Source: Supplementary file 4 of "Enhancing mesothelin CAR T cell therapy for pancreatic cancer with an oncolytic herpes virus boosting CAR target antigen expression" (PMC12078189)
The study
The authors engineered an oncolytic herpes simplex virus type 1 that carries the human mesothelin gene in place of both viral γ34.5 genes (HSV-MSLN), and test it with CAR T cells directed against mesothelin in mouse pancreatic cancer models.

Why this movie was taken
It is one of a set of time-lapse movies comparing culture conditions. The file has no descriptive caption; from the order in the text it is the condition with virus and no added T cells. KPC mouse pancreatic cancer cells expressing RFP were infected with HSV-MSLN at an MOI of 0.5; in the T cell conditions, T cells were added 24 h after infection and imaging followed. Single panel: red is RFP in the cancer cells, overlaid on a grey transmitted-light image. 20X objective, 37 °C, one image per hour for 36 h; the printed clock runs 00:00 to 00:36, read here as hours. Scale bar 100 µm. The authors measured total red area as a readout of the cancer cells.

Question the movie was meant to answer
What happens to the number, shape and red area of infected cancer cells over 36 h when no T cells are added?

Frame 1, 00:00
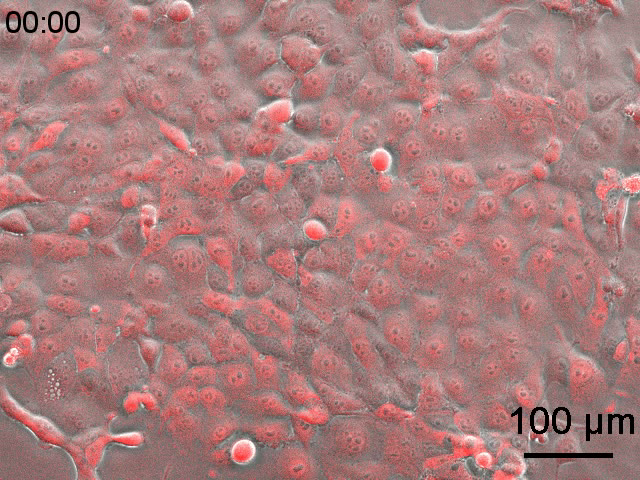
These KPC pancreatic cancer cells still form a nearly confluent epithelial sheet, so the infection has not yet visibly broken up the population. Most cells are flat and closely apposed, with clear nuclei and nucleoli. Stretched cells border a few gaps, and small clumps of rounded or shrunken cells suggest some damage or poor attachment.

RFP marks the cancer cells, and its uneven brightness probably combines differences in expression with cell thickness. It reports neither virus nor mesothelin, so infected cells cannot be picked out. If imaging began on the T cell schedule, infection is already about a day old. At an MOI of 0.5, random entry would initially infect roughly 40% of cells, leaving many for later spread.

HSV-1 normally uses γ34.5 to reverse the PKR-driven shutdown of protein synthesis; without it, replication favours cells with weak PKR defences (PMC4786305). Mouse origin alone need not protect these cells, since a related virus lacking γ34.5 and ICP47 replicates in a KPC line and damages it (PMC10405835). The inserted mesothelin should give CAR T cells a target, but with none added here, the movie tests what virus and culture conditions do alone.

The few bright, round, retracted cells could be in mitosis or early viral cytopathic effect; later division, reattachment or lysis would distinguish these.

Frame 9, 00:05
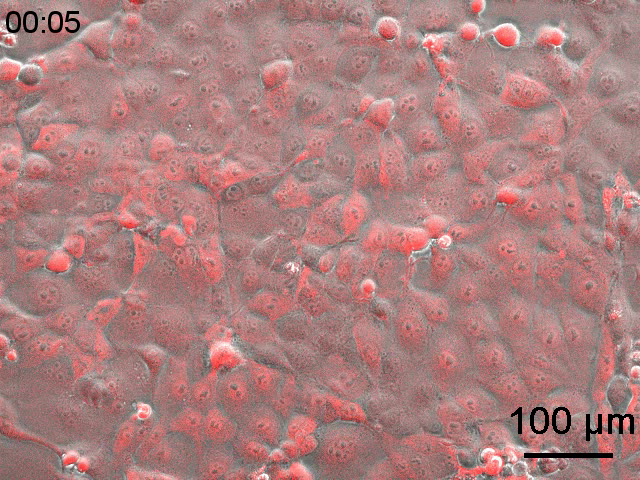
The cancer cell sheet is holding together while individual cells round up, divide or break down. Flat cells with distinct nucleoli still cover nearly the whole field, so there is no wave of lysis, and the branched cells bordering the lower-left gap have flattened.

One round, bright cell near the lower edge becomes a touching pair within an hour and is no longer rounded by 2 h, which fits mitosis and answers part of the earlier question. Another rounds up at 1 h and is a shrunken, blebbed remnant by 2 h, more like death. A dim cell beside the lower-left gap rounds, then crumples by 4 to 5 h, and could be dying or respreading.

Rounded cells now also sit along the upper edge of the sheet. Virus probably contributes to some of this, but ordinary turnover in a crowded culture could too. So far, gains and losses appear too scattered to change RFP area much.

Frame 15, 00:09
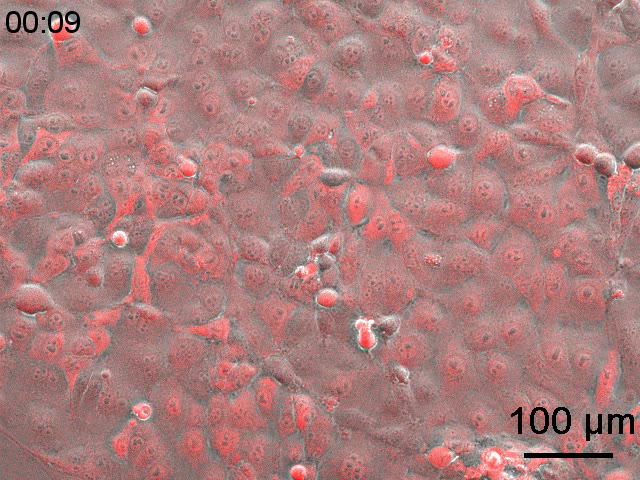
Single cells now go through a fuller death sequence while the sheet closes around them. Near the centre, a flat, elongated cancer cell pulls into a teardrop by 7 h, rounds by 8 h and is shrunken and blebbed by 9 h. That speed and blebbing suggest apoptosis-like death, with actomyosin probably contracting the cell as its adhesions release.

Not all rounding or blebbing is lethal. Left of centre, another large cell rounds at 7 h and becomes two bright, blebbing lobes at 8 h, yet at 9 h only flat, nucleated cells lie there. Blebbing daughters respreading after division would explain this at least as well as fragmentation and clearance within an hour. Beside the right-hand gap, one dim round cell at 7 h is a touching pair at 8 to 9 h, which also fits division.

The neighbours probably spread into any vacated space, since no lasting holes open. The deaths stay scattered rather than forming an expanding plaque, so efficient cell-to-cell viral spread is not evident. They could be viral cytopathic effect or crowding turnover. RFP area should therefore hold nearly steady, partly because some bright remnants persist and would still count.

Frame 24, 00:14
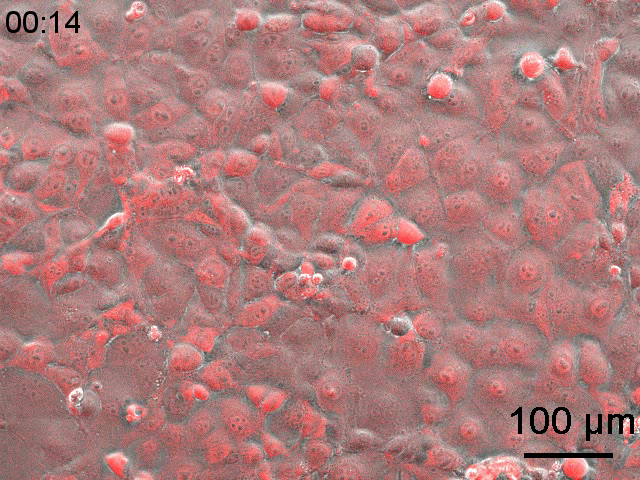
Rounding up is turning out to be a state from which these cancer cells reach different fates. In the upper right, a bright branched cell detaches its processes and is a smooth sphere by 11 h. It and a neighbour that is round by 13 h are still unblebbed at 14 h. Three hours rounded is long for an ordinary mitosis, so the first cell may be stalled in division or rounding through viral cytopathic effect, which in HSV infection involves cytoskeletal collapse and lost adhesion.

By contrast, a compact bright cell above the centre appears to have spread back into the sheet by 13 to 14 h, and the touching cells beside the right-hand gap also flatten, supporting division there. A large cell near the left edge goes the other way, collapsing into blebs between 9 and 10 h.

The sheet remains nearly continuous, with no spreading plaque. RFP area has begun to climb after a flat start, from about 41% of the field above a fixed cut-off at 9 h to 49% at 14 h. More cells are compact along the upper part of the sheet, and contraction concentrates RFP, while reporter may also be accumulating, so this rise need not mean more cells.

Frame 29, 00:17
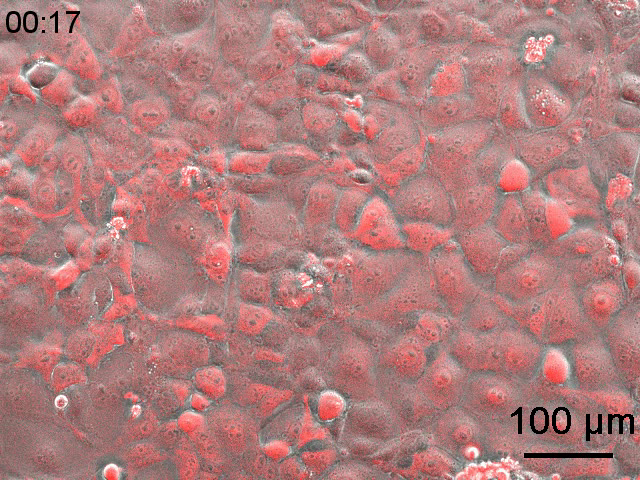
The paused, rounded cancer cells are now resolving, and in opposite directions. Of the two upper-right spheres, the one nearer the edge is still smooth at 15 h but a blebbed cluster by 16 h, so its prolonged rounding ended in death, whether from failed mitosis or viral cytopathic effect. The other is already flattening at 15 h and has spread by 17 h, so its rounding was reversible. At left, a stretched, bright-tipped cell also collapses into blebs between 14 and 15 h.

Below centre, two rounded cells touch at 15 h; one is no longer evident at 16 h, while its partner flattens by 17 h. Division with uneven respreading or loss of one cell could explain this.

Most compact cells along the upper sheet have flattened too, so their earlier contraction was not a spreading lethal front. New rounding at right and near the lower edge keeps the turnover going, yet the sheet stays closed. RFP-positive debris persists, so the area readout probably lags behind death.

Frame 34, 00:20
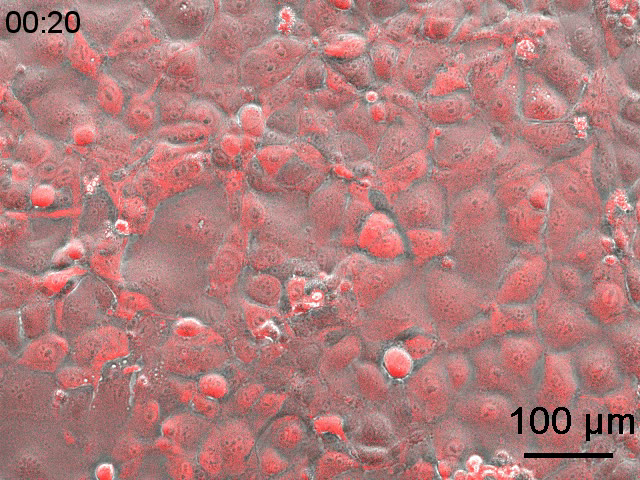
The cancer cell sheet is replacing lost cells partly by stretching survivors. At left, a narrow RFP-bright cell wedge pulls back between 18 and 20 h, and a very broad, pale cell occupies that ground with no gap. Such large, thin cells could be polyploid or simply well spread; HSV-driven fusion is possible, but I see no clear cluster of nuclei to support it. Thin cells look dim, yet RFP area has still grown, from about 39% of the field in the first hours to 54% now, so brighter neighbours more than offset the thinning and RFP area is not tracking cell number.

Most of the right-hand cells that had rounded, including two that contracted at 18 h, have flattened by 19 to 20 h, so that rounding was largely reversible or mitotic. Below centre, however, a smooth round cell at 17 h is crumpled by 18 h, probably dying. Three cells round up near the left edge by 19 h; one is no longer round at 20 h, its fate unclear. A fresh sphere at lower centre-right keeps the turnover going. The rounding shifts between regions without leaving a lysed zone, so there is still no sign of plaque-like viral spread.

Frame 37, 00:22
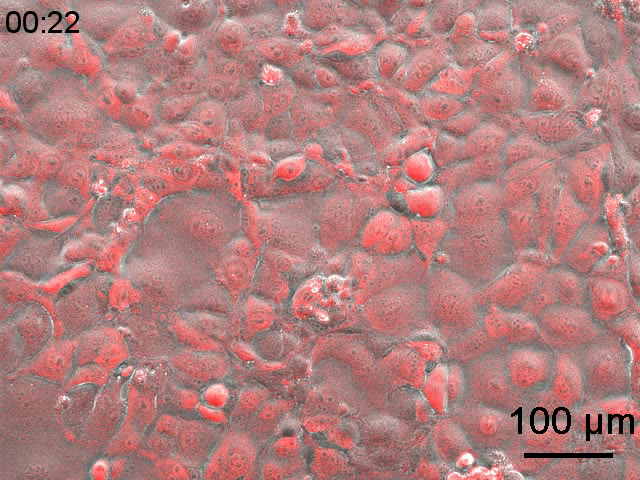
Recovery is keeping pace with loss in this infected cancer cell sheet, because most cells that had rounded are reattaching. The left-edge cells whose fate was unclear have mostly flattened by 21 h. The lower centre-right sphere is still round then, but by 22 h two spread RFP-bright cells lie near its position, which fits division, although simple respreading is possible. Two new bright, rounded cells appear right of centre within the last hour, either daughters or neighbours contracting together.

Near the centre, broken RFP-bright material becomes a compact, vesicle-filled mass by 22 h. This could be dying cells packing together or neighbours engulfing remains; epithelial cells can clear corpses this way, but uptake is not resolved here. A crumpled body beside it is gone by 21 h, with flat cells left there. A new blebbed remnant above centre indicates either rapid death or drifted debris.

Broad, thin cells still cover the ground, so death has not become a spreading viral lesion. RFP area should change little despite continued turnover.

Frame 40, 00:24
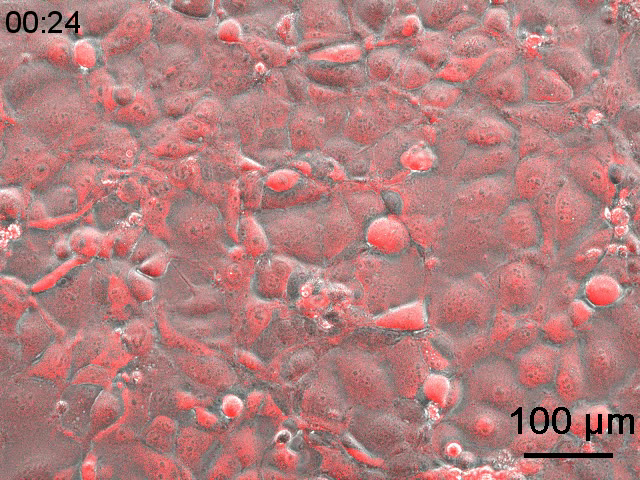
Rounding has picked up again, this time in some of the large, well-spread cancer cells. Right of centre, a broad RFP-bright cell draws up at 23 h and is a smooth sphere roughly 45 µm across by 24 h. Below it, a wide, flat cell retracts into a wedge within the last hour, with thin cells still covering the ground. New spheres at the right and upper left also come from flat cells. A very large sphere could be a polyploid cell entering mitosis, while the wedge looks more like lost adhesion, from viral cytopathic effect or neighbour tension.

The earlier bright pair diverges: the lower cell is no longer round at 23 h, probably having respread, and the upper turns lumpy by 24 h. The lower centre-right cell I read as a possible daughter rounds again beside blebbed debris, which weakens that reading. The central corpse mass loosens, perhaps through clearance or dispersal. RFP area is the highest so far at 23 h, about 56% of the field against 39% in the first hours, and slips to 55% at 24 h as these cells round. The sheet still shows no plaque.

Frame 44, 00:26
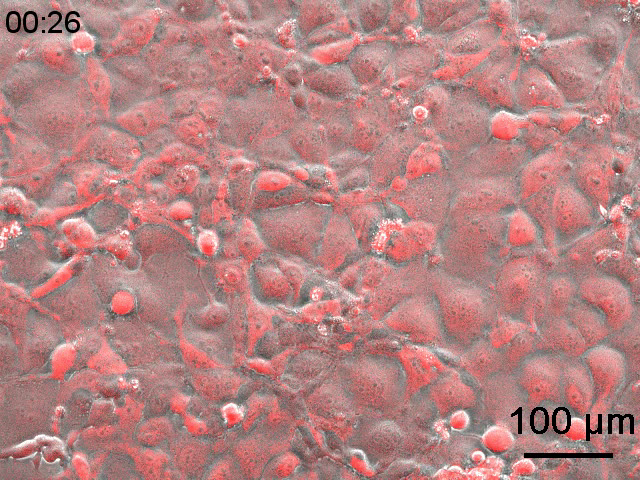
Most of the cancer cells that rounded at 24 h lose that shape within two hours, with mixed fates. The right-hand sphere is already flat by 25 h, and the lumpy upper cell of the earlier pair is spread with a clear nucleus by 26 h, so its lumpiness was not death.

The giant sphere is shrinking and flattening at 25 h; by 26 h a flat, RFP-bright cell lies there against blebbed debris. An unequal division with one dying daughter could explain this, as could a neighbour beside a corpse. The retracted wedge crumples at 25 h, which favours failing adhesion, and a flat cell occupies its place an hour later, either a respread survivor or a neighbour filling in.

New rounding appears at the left, upper right and lower right. At the lower-left edge, a dim domed cell shrivels, probably dying. The central corpse mass thins to scattered fragments. RFP area, which had risen until 23 h, now falls from about 55 to 51% of the field, as broad, dim cells take over more of it. The cells still form a nearly continuous sheet, so turnover remains dispersed rather than plaque-like.

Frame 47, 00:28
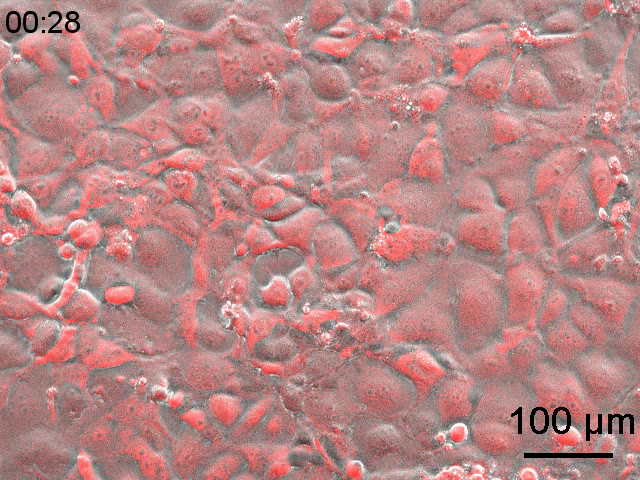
The cancer cells are still balancing loss with reattachment and probable division. The upper-left round cell becomes a close, elongated pair by 27 h and flattens by 28 h, which fits mitosis. The left-hand sphere stays smooth at 27 h, then lengthens into a bar by 28 h; this could be anaphase elongation, though two daughters are not yet resolved. At right, a cell contracts into a thick bar at 27 h and an hour later only flat cells lie there, while the upper-right and lower-right spheres also respread.

Death continues among them. Left of centre, a thin, dim cell withdraws its tail, rounds by 27 h and is blebbed debris by 28 h, an apoptosis-like course. The shrivelled lower-left cell is gone by 27 h, replaced by a pale, spread cell.

Near the centre, a newly contracted cell leaves a pale area, either bare or thinly covered, and cells along the left side remain narrowed and rounded. These could be viral cytopathic effect or local tension. The sheet elsewhere is closed, so RFP area probably remains near steady.

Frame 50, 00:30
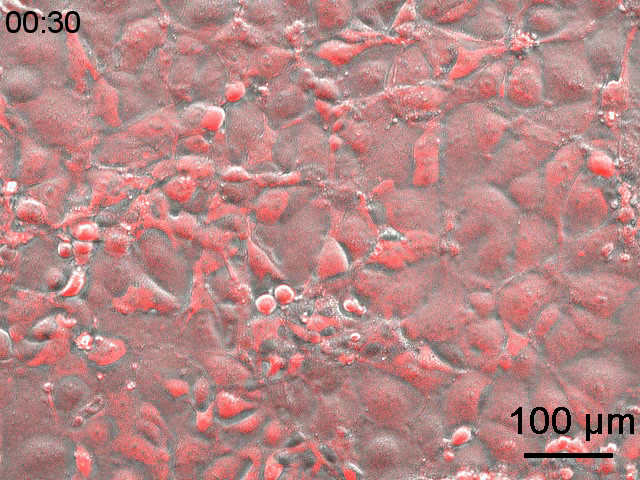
The infected cancer cells keep cycling through rounding and respreading, and they are still covering ground that contracting neighbours give up. The left-hand bar is two-lobed at 29 h and flat by 30 h, which supports division without clearly resolving two daughters. At right, a broad cell draws up into a smooth oval about 50 µm long at 29 h and only flat cells lie there an hour later, so this rounding was brief, perhaps mitosis of a large cell.

Near the centre, a broad, thin cell now covers the pale area. The contracted cell there and its neighbour probably became the two touching spheres; both were already separate at 28 h, so their pairing need not mean division.

Other cells are losing adhesion: the narrow strand at left shortens into a compact crescent, and new blebs appear below it. Rounded cells and fragments now gather from the left edge to the centre, possibly through local viral damage or tension, but without an open, expanding plaque. The newly rounded cells at upper left and right remain unblebbed.

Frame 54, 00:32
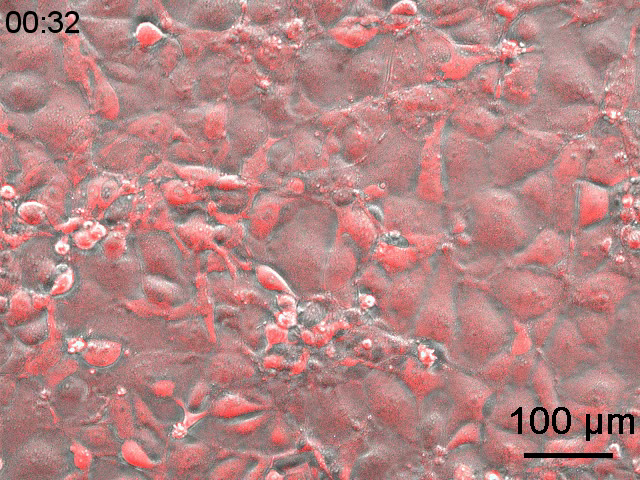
The cancer cells' two outcomes are separating by place: rounding in the intact sheet mostly reverses, while the disturbed strip from the left edge to the centre keeps accumulating contracted and dying cells. The sphere at upper right has flattened by 31 h and the one at upper left by 32 h, so neither was committed to death; a new one rounds near the upper-left edge.

By contrast, the two touching central spheres become lumpy by 31 h and an irregular, blebbed cluster by 32 h. This could be early death, but blebbing alone can be transient, and both bodies remain RFP-bright. The elongated cell beside them shortens into a teardrop, probably losing adhesion. New blebbed remnants appear lower right of the cluster and at lower left, and the left-hand spheres become a lobed clump.

Next to the broad central cell, a wedge-shaped neighbour contracts at 31 h, yet a flat cell lies there an hour later. This local clustering could reflect limited viral spread or shared mechanical stress. Survivors still cover most ground, and RFP area changes little, staying at 46 to 48% of the field.

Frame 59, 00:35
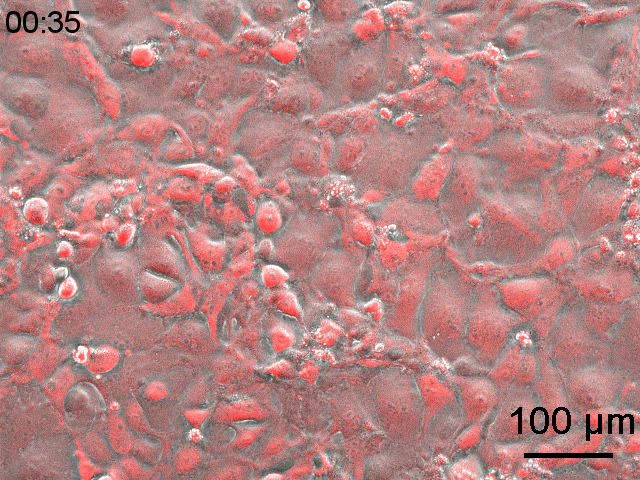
The cancer cells still renew their cover faster than scattered deaths can open it, so almost 35 h of imaging without T cells has not cleared the sheet. The upper-left sphere stays smooth to 33 h, then keeps a compact RFP-bright body inside a rough fringe at 34 to 35 h; blebs there would point toward death, retraction fibres only to lost adhesion. At right, a small teardrop cell becomes a blebbed remnant between 33 and 34 h. Nearer the right edge, a larger cell has contracted at 32 h and is a teardrop against a second bright body at 33 h, yet only flat cells occupy its place at 34 h, so it respread, perhaps after dividing.

In the central strip, the two blebbed spheres smooth over from 33 h and by 35 h compact, RFP-bright cells with smooth outlines lie there, so that blebbing was probably transient, although debris persists around them. The teardrop cell rounds further, and a neighbour bordering the broad central cell also rounds by 35 h.

New fragments above that broad cell and in the upper sheet show that death continues. Viral damage probably contributes, but crowding turnover remains possible.

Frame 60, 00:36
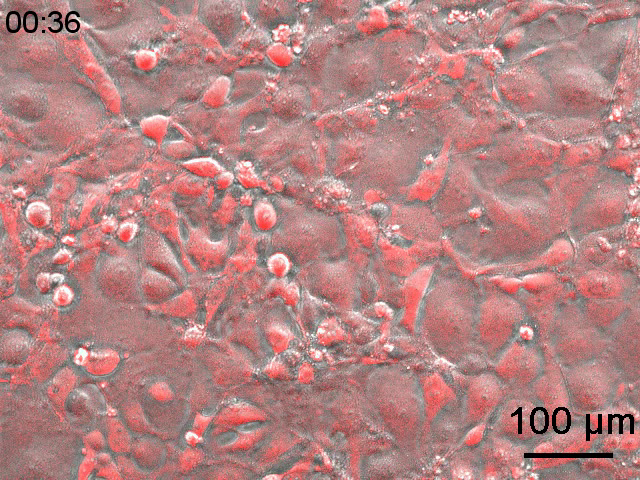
The cancer cells end the movie with contraction and death concentrated in the left-to-central strip, while broad, thin survivors still cover most of the ground. Along the strip's upper border, a flat, arched cell draws into a wedge tethered by thin processes within the hour, its spindle-shaped neighbour shortens, and the RFP-bright cell beside that neighbour breaks into blebs. The teardrop cell is now a sphere. These changes fit actomyosin contraction with failing adhesion, possibly from viral cytopathic effect, but only the blebbed cell looks clearly dying.

At right, a flat cell becomes a two-lobed bar, perhaps dividing or simply contracting. The upper-left sphere keeps its smooth, RFP-bright body within a reduced fringe, so after about four hours rounded it is still not clearly dead.

Over 36 h, debris accumulates and more cells become either compact or very broad, without plaque-like clearance. RFP area ends at about 48% of the field, above its 40% start but below the 56% reached at 23 h, although the cells are visibly fewer. It therefore cannot stand in for cell number, because contraction, thinning, bright remnants and reporter level all change it.

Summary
The KPC cancer cells keep a nearly continuous sheet by spreading into ground that dying or contracting neighbours give up. At 0 h they are small and closely packed, and by 14 h they have covered the lower-left gap. Rounded cells meet different fates throughout: some divide or respread, while others bleb and fragment within a few hours, as in apoptosis. Blebbing alone is a poor guide, because some blebbing cells smooth over again. From about 27 h, compact cells and debris gather from the left edge to the centre, yet no bare, expanding plaque opens.

By 36 h the sheet has fewer, much broader cells, so enlargement as well as division maintains cover. RFP area does not follow that loss: it is flat for 8 h, climbs to a peak at 23 h, then partly falls. Viral cytopathic effect may drive the rounding and death, and loss of γ34.5 may limit it, but neither RFP nor morphology identifies infected cells, and crowding or culture stress could contribute.

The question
The movie answers this partly. Without added T cells, the cancer cells are not cleared over 36 h. Their number falls: in one square about 250 µm wide, right of centre, I count by eye roughly 37 nuclei at 0 h and about 17 cells at 36 h. Their shapes diverge into broad, thin survivors and compact, rounded or blebbed cells, seen at 24, 30 and 36 h. RFP area above a fixed cut-off is about 40% of the field at 0 h, 56% at 23 h, 46% at 31 h and 48% at 36 h, so it ends above its start. The values depend on the cut-off, but the rise and later fall do not.

The paper's other movies carry no captions, so their conditions are inferred from file order and visible T cells. In the one without T cells that is probably also virus-free, RFP area keeps rising to the end and packed RFP-bright cells remain, so the fall after 23 h could be a viral effect. In the one that is probably virus with CAR T cells, the sheet breaks into clumps and bare ground opens. These are single fields, so the comparison is only suggestive.

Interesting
1. Survivors become very broad between 12 and 36 h. They could be polyploid, fused or simply spread. I am fairly sure of the enlargement, but not its cause, and some broad, pale cells also appear in the probable virus-free movie. Membrane and nuclear labels with DNA-content measurement would separate these, and mixing two differently labelled populations would test fusion.

2. Nuclei and nucleoli, distinct in most cells at 0 and 12 h, break into small scattered dots by 20 h and are hard to see by 28 to 36 h. HSV-1 disperses the nucleolar protein nucleolin in other cells (PMC10535440), but nucleoli also fade in the probable virus-free movie, so thinning or focus drift may be enough. My confidence in a viral cause is low. Staining DNA, nucleolin and the viral protein ICP8, with an uninfected control, would test this.

3. Late contraction and death cluster in the left-to-central strip, where bright debris and rounded edges cover two to four times the share seen in the right half from 27 h. This could mean limited viral spread, local tension or stress from debris. I am moderately sure of the clustering, from one field. A virus expressing a reporter, alongside caspase imaging and an uninfected control, would show whether death follows infection; inhibiting myosin would test tension.

